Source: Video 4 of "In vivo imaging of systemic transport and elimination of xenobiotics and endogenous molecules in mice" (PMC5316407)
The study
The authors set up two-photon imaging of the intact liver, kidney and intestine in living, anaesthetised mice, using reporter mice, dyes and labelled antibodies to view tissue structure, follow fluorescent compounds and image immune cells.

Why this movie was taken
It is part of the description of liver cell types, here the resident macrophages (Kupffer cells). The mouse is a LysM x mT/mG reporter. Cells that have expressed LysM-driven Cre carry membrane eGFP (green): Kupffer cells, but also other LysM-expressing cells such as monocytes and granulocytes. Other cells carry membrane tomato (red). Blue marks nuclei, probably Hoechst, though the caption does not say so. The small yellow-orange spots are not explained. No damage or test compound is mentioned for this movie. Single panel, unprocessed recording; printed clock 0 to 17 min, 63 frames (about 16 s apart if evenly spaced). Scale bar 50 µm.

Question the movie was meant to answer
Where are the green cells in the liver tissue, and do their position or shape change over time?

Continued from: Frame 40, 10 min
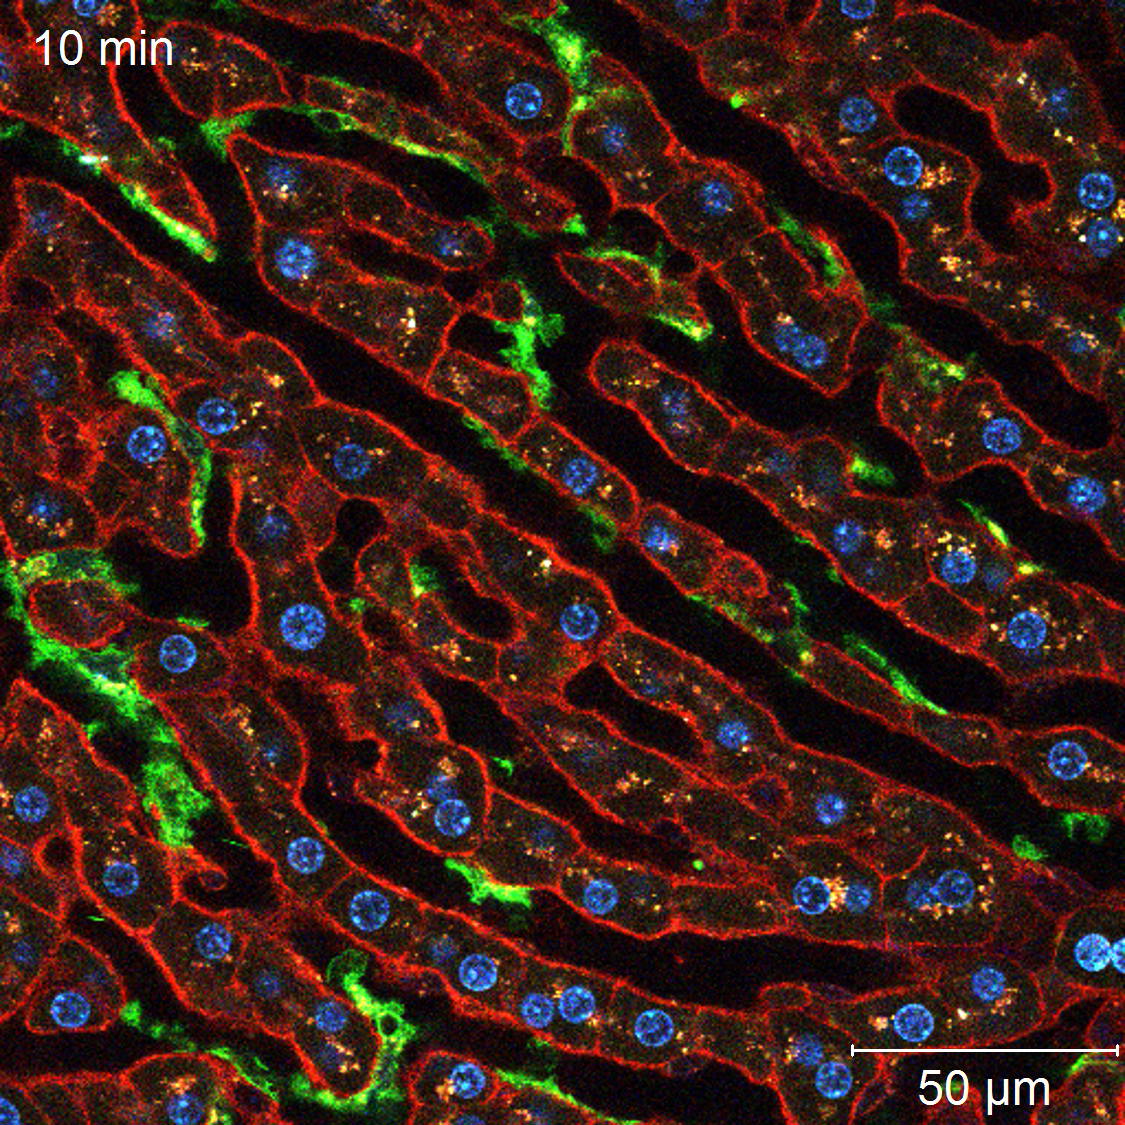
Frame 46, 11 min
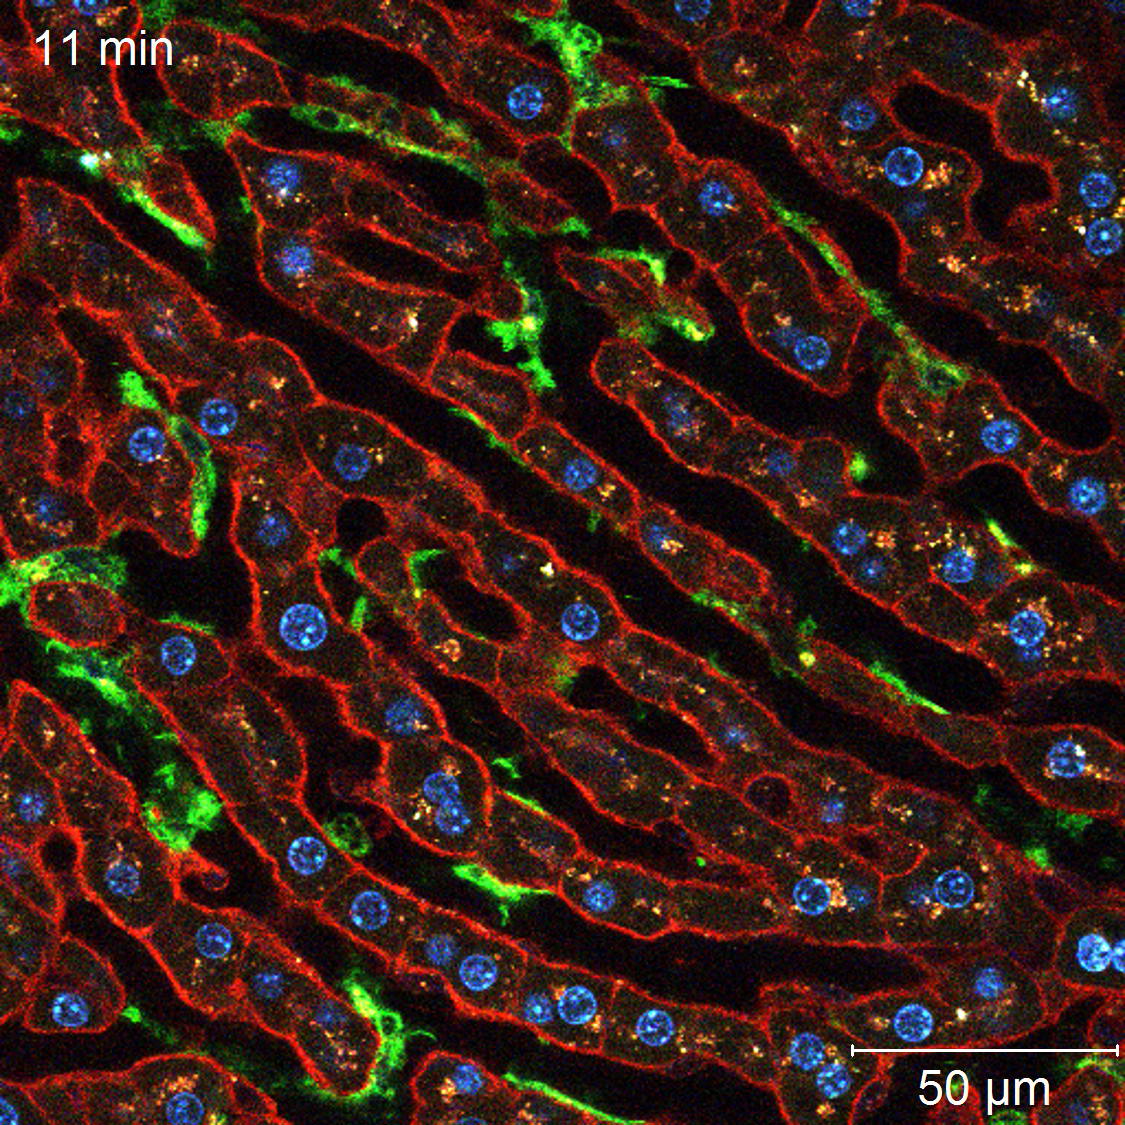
A leukocyte-sized eGFP-positive cell, about 8 µm across, now lodges in the sinusoid below the central plates. It stays for three scans, rounds up and shifts only a few micrometres, much too slowly for free flow, so it is probably adhering or crawling, or briefly held by the narrow vessel. Dark pockets inside it would suit a lobed nucleus, but cannot separate granulocyte from monocyte. A faint tomato-positive body beside it may be another blood cell.

The large Kupffer cell mass clears more of its middle, leaving curved strands, while its lower end packs into a dense ball and then hollows out in the last scan. The tomato-positive spot stays there through most of this, consistent with held material.

A second large lobe joins the Kupffer cell on the lower central plate for one scan only, more likely a passing leukocyte than a protrusion. Along an upper plate, scattered eGFP patches become one long process, but changing hepatocyte nuclei nearby suggest that focus contributes.

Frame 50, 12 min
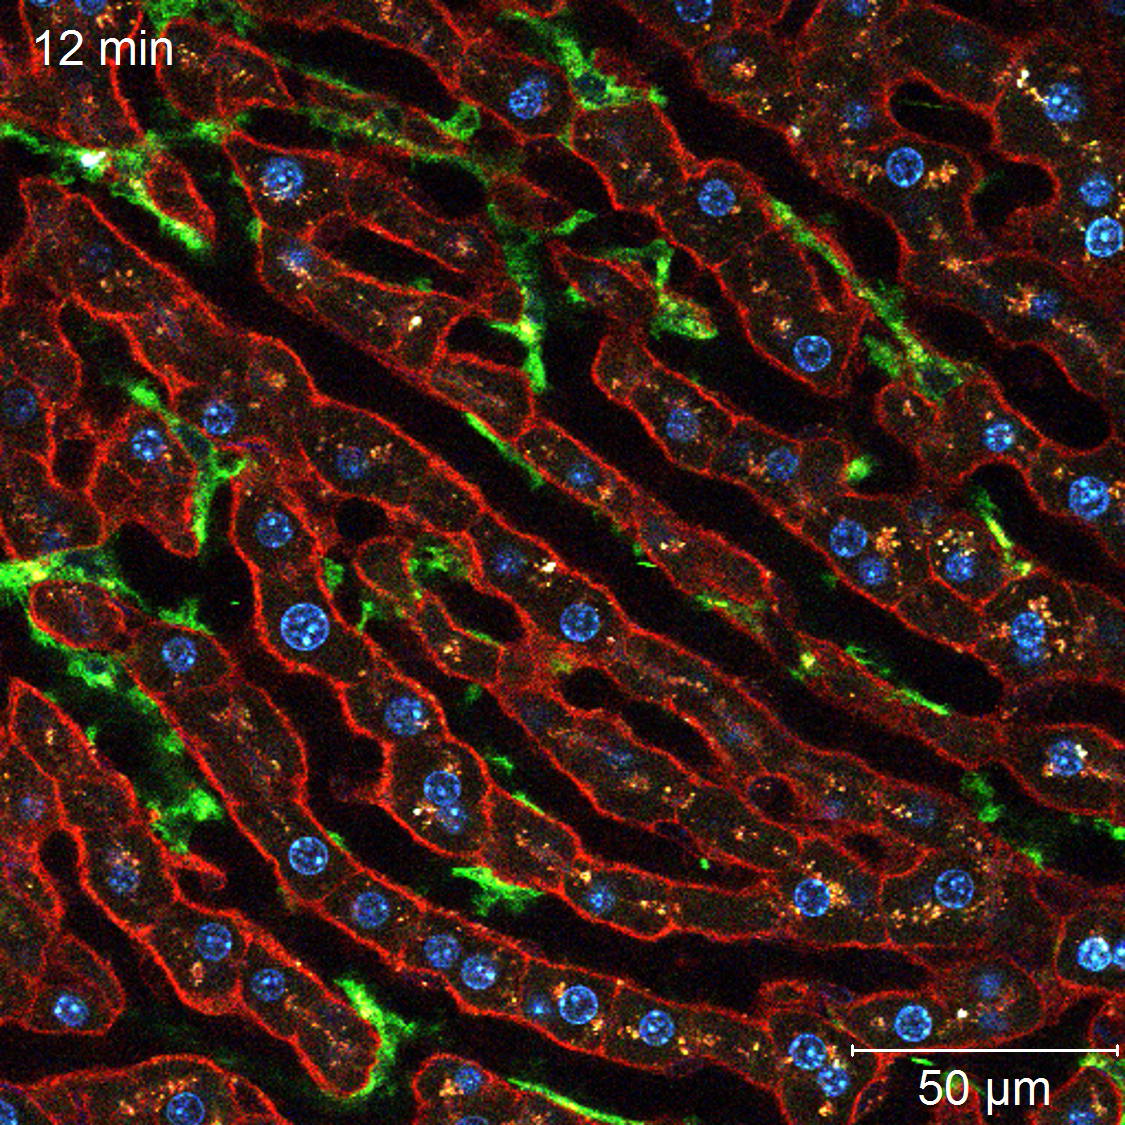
The lodged leukocyte-sized cell leaves within one scan, and its sinusoid stays open. Its stop was therefore brief: it probably detached into the flow, though it may have moved out of plane.

The Kupffer cells stay put and keep remodelling. In the large mass, coiled membrane folds rise into the middle, collapse within a scan into a lump along one wall, then shrink to patches, while the dense lower end loosens. This again suggests ruffles that form and are withdrawn. The tomato-positive spot remains in the lower end, still consistent with held material.

A slender Kupffer cell farther up gains a side branch about 10 µm long, becoming Y-shaped within about a minute. Signal appears near the opposite plate before it visibly joins the cell, so part of the branch probably lay out of plane.

In a small central sinusoid, a short eGFP-positive hook opens into a curved loop, then becomes a ruffled patch. The loop resembles a sampling or engulfing cup, but no cargo is visible.

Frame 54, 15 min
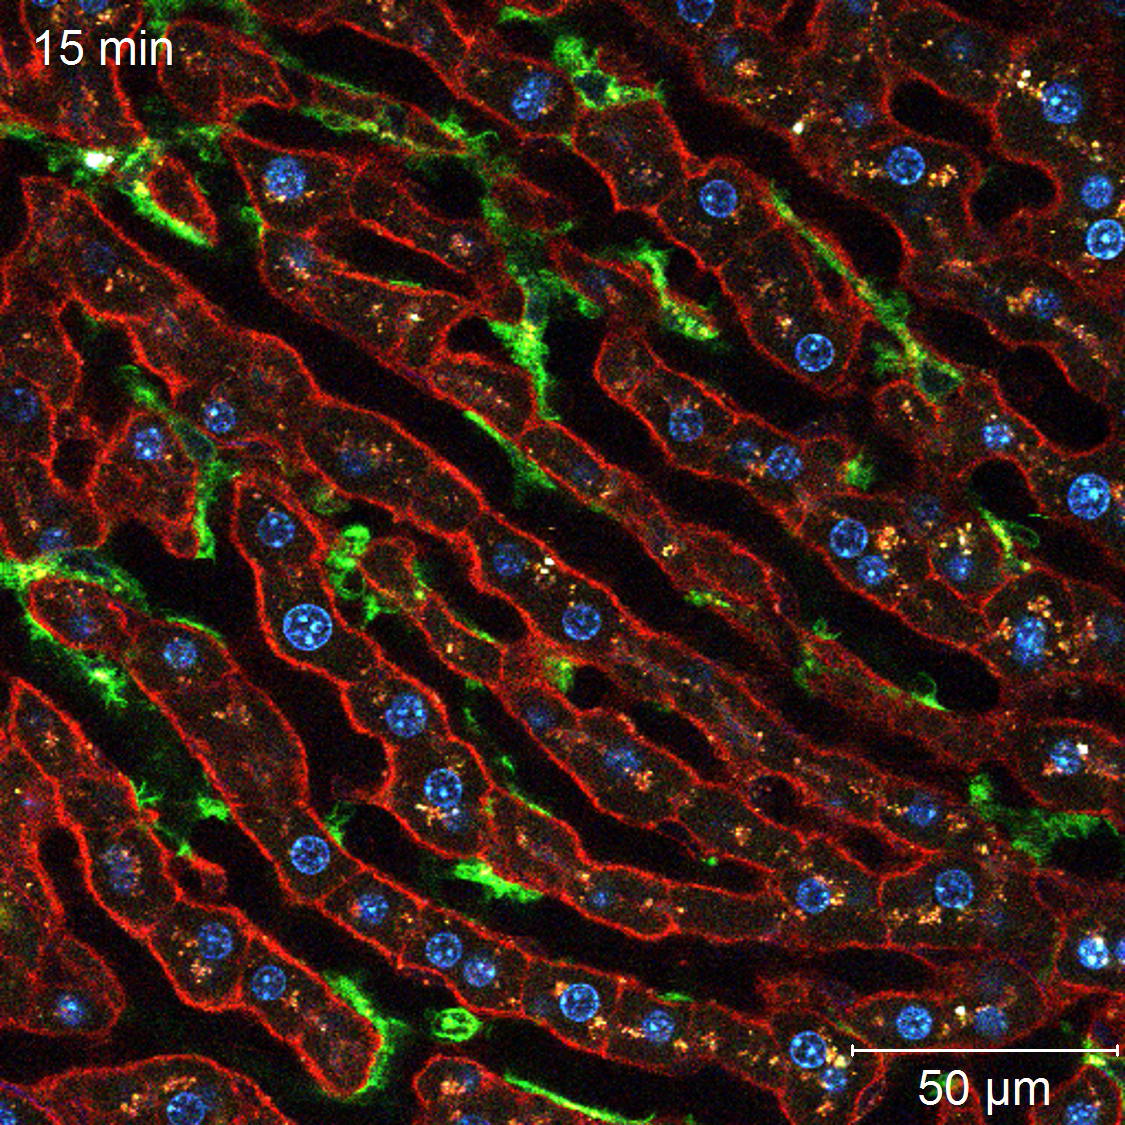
A leukocyte is now moving along a sinusoid at crawling pace, the clearest directed movement so far. An eGFP-positive cell 12 to 13 µm long lies stretched along the hepatocyte plate near the lower plate tip and advances about 3 µm per scan toward the Kupffer cell there, then shortens to about 9 µm, while neighbouring hepatocytes hold still. It covers about 9 µm in three scans, roughly 12 µm/min, so it is probably crawling by adhesion and actin-driven protrusion rather than being carried by blood. Its changing dark pockets suit a lobed nucleus, though a monocyte remains possible. An elongated eGFP profile elsewhere lasts one scan, as expected of a cell in flow.

In a narrow central sinusoid, a round eGFP-positive body about 6 µm across appears, shifts a few micrometres, then moves about 4 µm down the lumen until it lies against a looped Kupffer cell process. Movement of the whole body favours a second crawling leukocyte over a bulb of the same cell; engulfment is not shown.

The Kupffer cells keep their addresses. The large mass shows only small patches at its lower end and the Y-shaped cell little of its side branch, but the clock jumps from 12 to 14 min before these scans and many hepatocyte nuclei have changed, so the plane moved and this need not be withdrawal. The tomato-positive spot now merges with a knob of the sinusoid wall, favouring endothelium over captured material.

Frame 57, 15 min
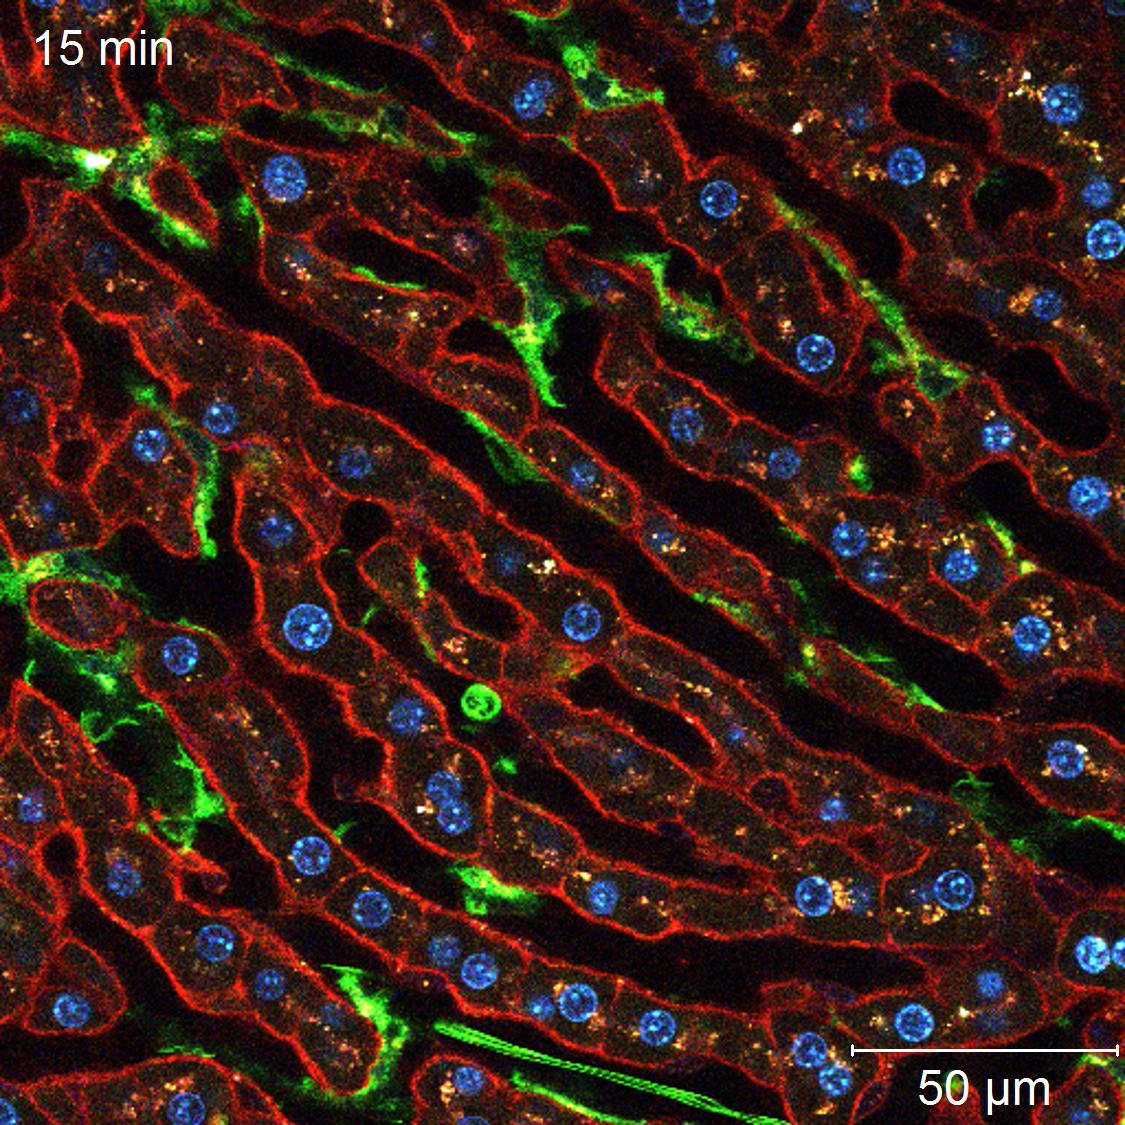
The crawling leukocyte reverses and then leaves the plate tip, which weakens my reading of directed migration toward the Kupffer cell. It first shifts about 2 µm away, then is gone by the next scan; neighbouring nuclei do not change then, so it probably detached into the flow. One scan later, parallel eGFP streaks about 65 µm long run down the same sinusoid, probably a leukocyte in flow smeared by scanning; whether it is the same cell cannot be told.

In a neighbouring sinusoid, a round cell about 7 to 8 µm across with dark, lobe-like pockets appears, and in the next scan a similar one sits about 40 µm away. Their undistorted outlines mean each was nearly still when scanned; one cell hopping or two separate cells would both fit.

The body in the narrow sinusoid moves on alongside the looped process, about 10 µm in all since it was at the upper end of that lumen, and compacts into a ball about 7 µm across, as a crawling leukocyte would. It is gone in the last scan, either detached or out of plane.

In that same scan the large Kupffer cell mass changes from a thin wall strand to branched folds at its lower end. Hepatocyte nuclei change across the whole field at that moment, the largest step of the recording, so most of this is membrane coming into view rather than rebuilding. The mass is still anchored.

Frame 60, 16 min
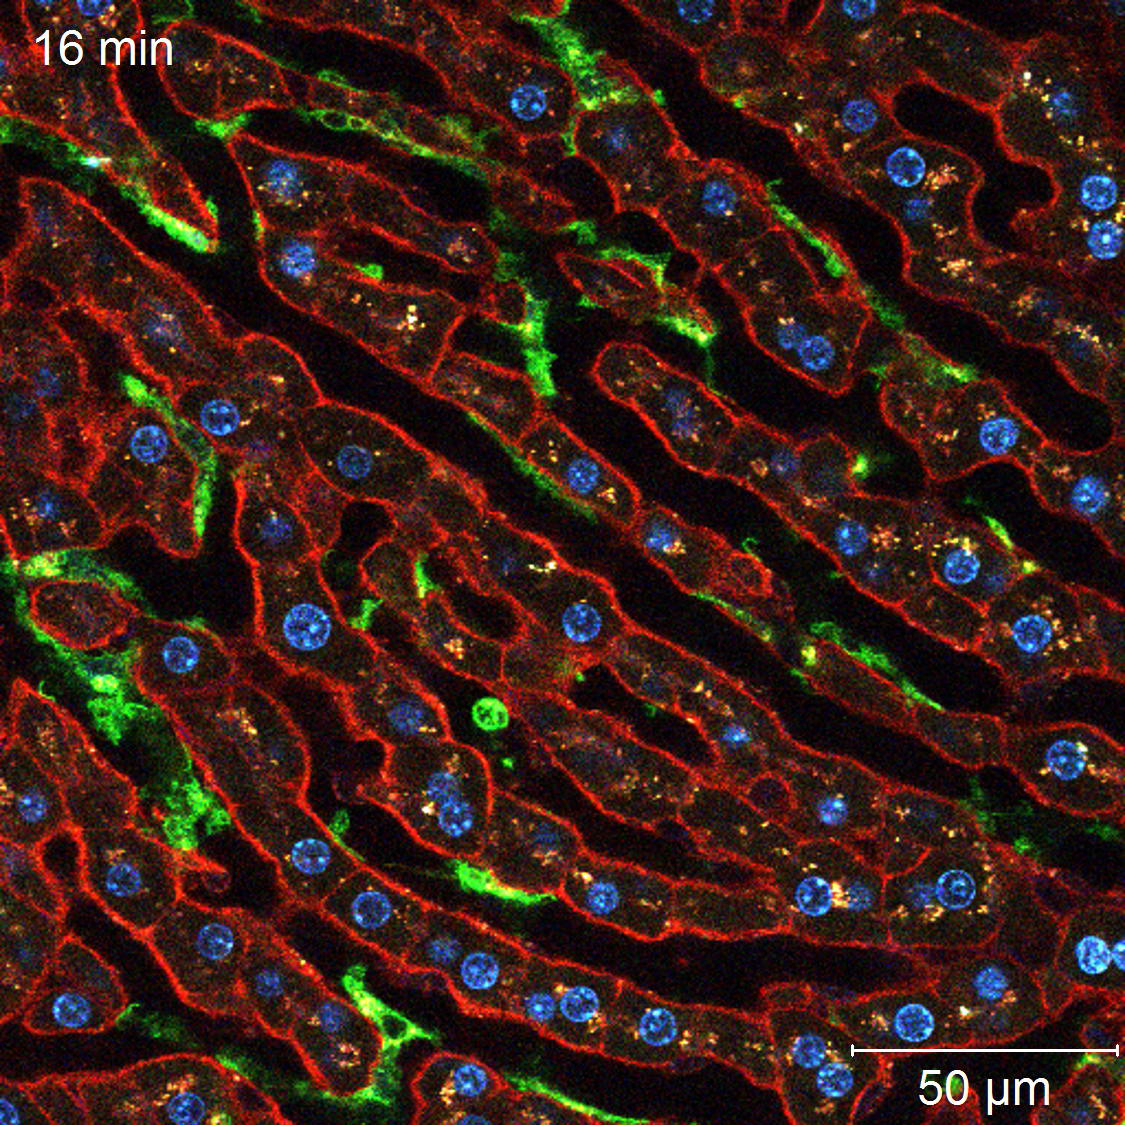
A leukocyte has now arrested in the central sinusoid. The second of the two round eGFP-positive cells, about 7 µm across, stays through four scans and creeps only about 3 µm along the vessel, far too slowly for free flow, so it is probably held by adhesion or crawling slowly. Its shifting dark pockets would suit a lobed nucleus, but do not exclude a monocyte. The long streaks nearby last one scan, as expected of a cell carried by blood.

The large Kupffer cell mass keeps reworking its membrane. Next to its open middle, on the side of the cell body, thin strands curl into loops and then pack into a ruffled ball within about half a minute. Neighbouring nuclei stay steady through these scans, favouring actin-driven ruffling over focus change. In the last scan its lower end spreads from a condensed patch into a folded cluster, but hepatocyte nuclei change across the field in that scan, so this cannot be separated from a shift of the plane.

The Kupffer cell on the lower central plate flattens into a crescent, then shows a fine process in the lumen. In the upper plates hepatocyte nuclei change, so Kupffer cell changes there may partly reflect focus.

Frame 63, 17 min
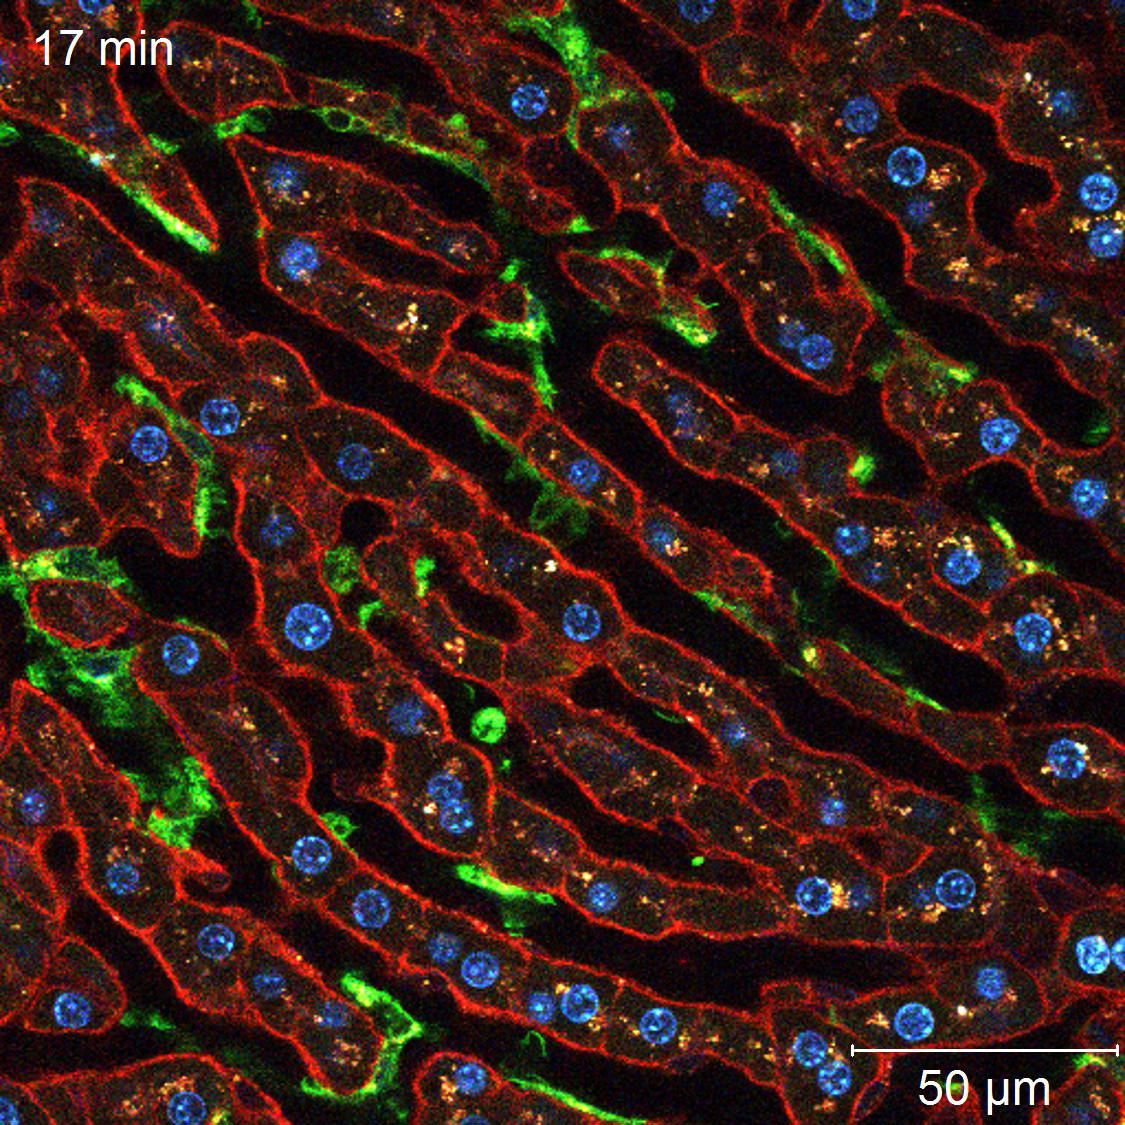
The Kupffer cells finish the recording at the same addresses, still reshaping. A flattened cell in the long central sinusoid raises a lacy fold about 10 µm into the lumen within one scan and keeps it to the end. Neighbouring hepatocyte nuclei hold still, favouring actin-driven protrusion, probably to sample passing blood. The large mass fills much of its middle and compacts its lower end, then loosens both again; nuclei beside it change slightly in these last two scans, so focus may contribute. The tomato-positive spot at its lower end sits where a knob of the sinusoid wall showed around 15 min, so it is more likely endothelium than captured material. The lower central cell keeps and broadens its lumenal process while streaked eGFP, probably a leukocyte in flow, passes in one scan.

The arrested leukocyte remains round and creeps only about 2 µm, so it is still adherent or crawling. Another eGFP-positive body, about 7 µm across, appears in a small sinusoid in the last scan, so its stay cannot be judged.

Over 17 minutes, Kupffer cells are sessile but restless, while leukocyte-like cells arrest briefly, creep or pass.

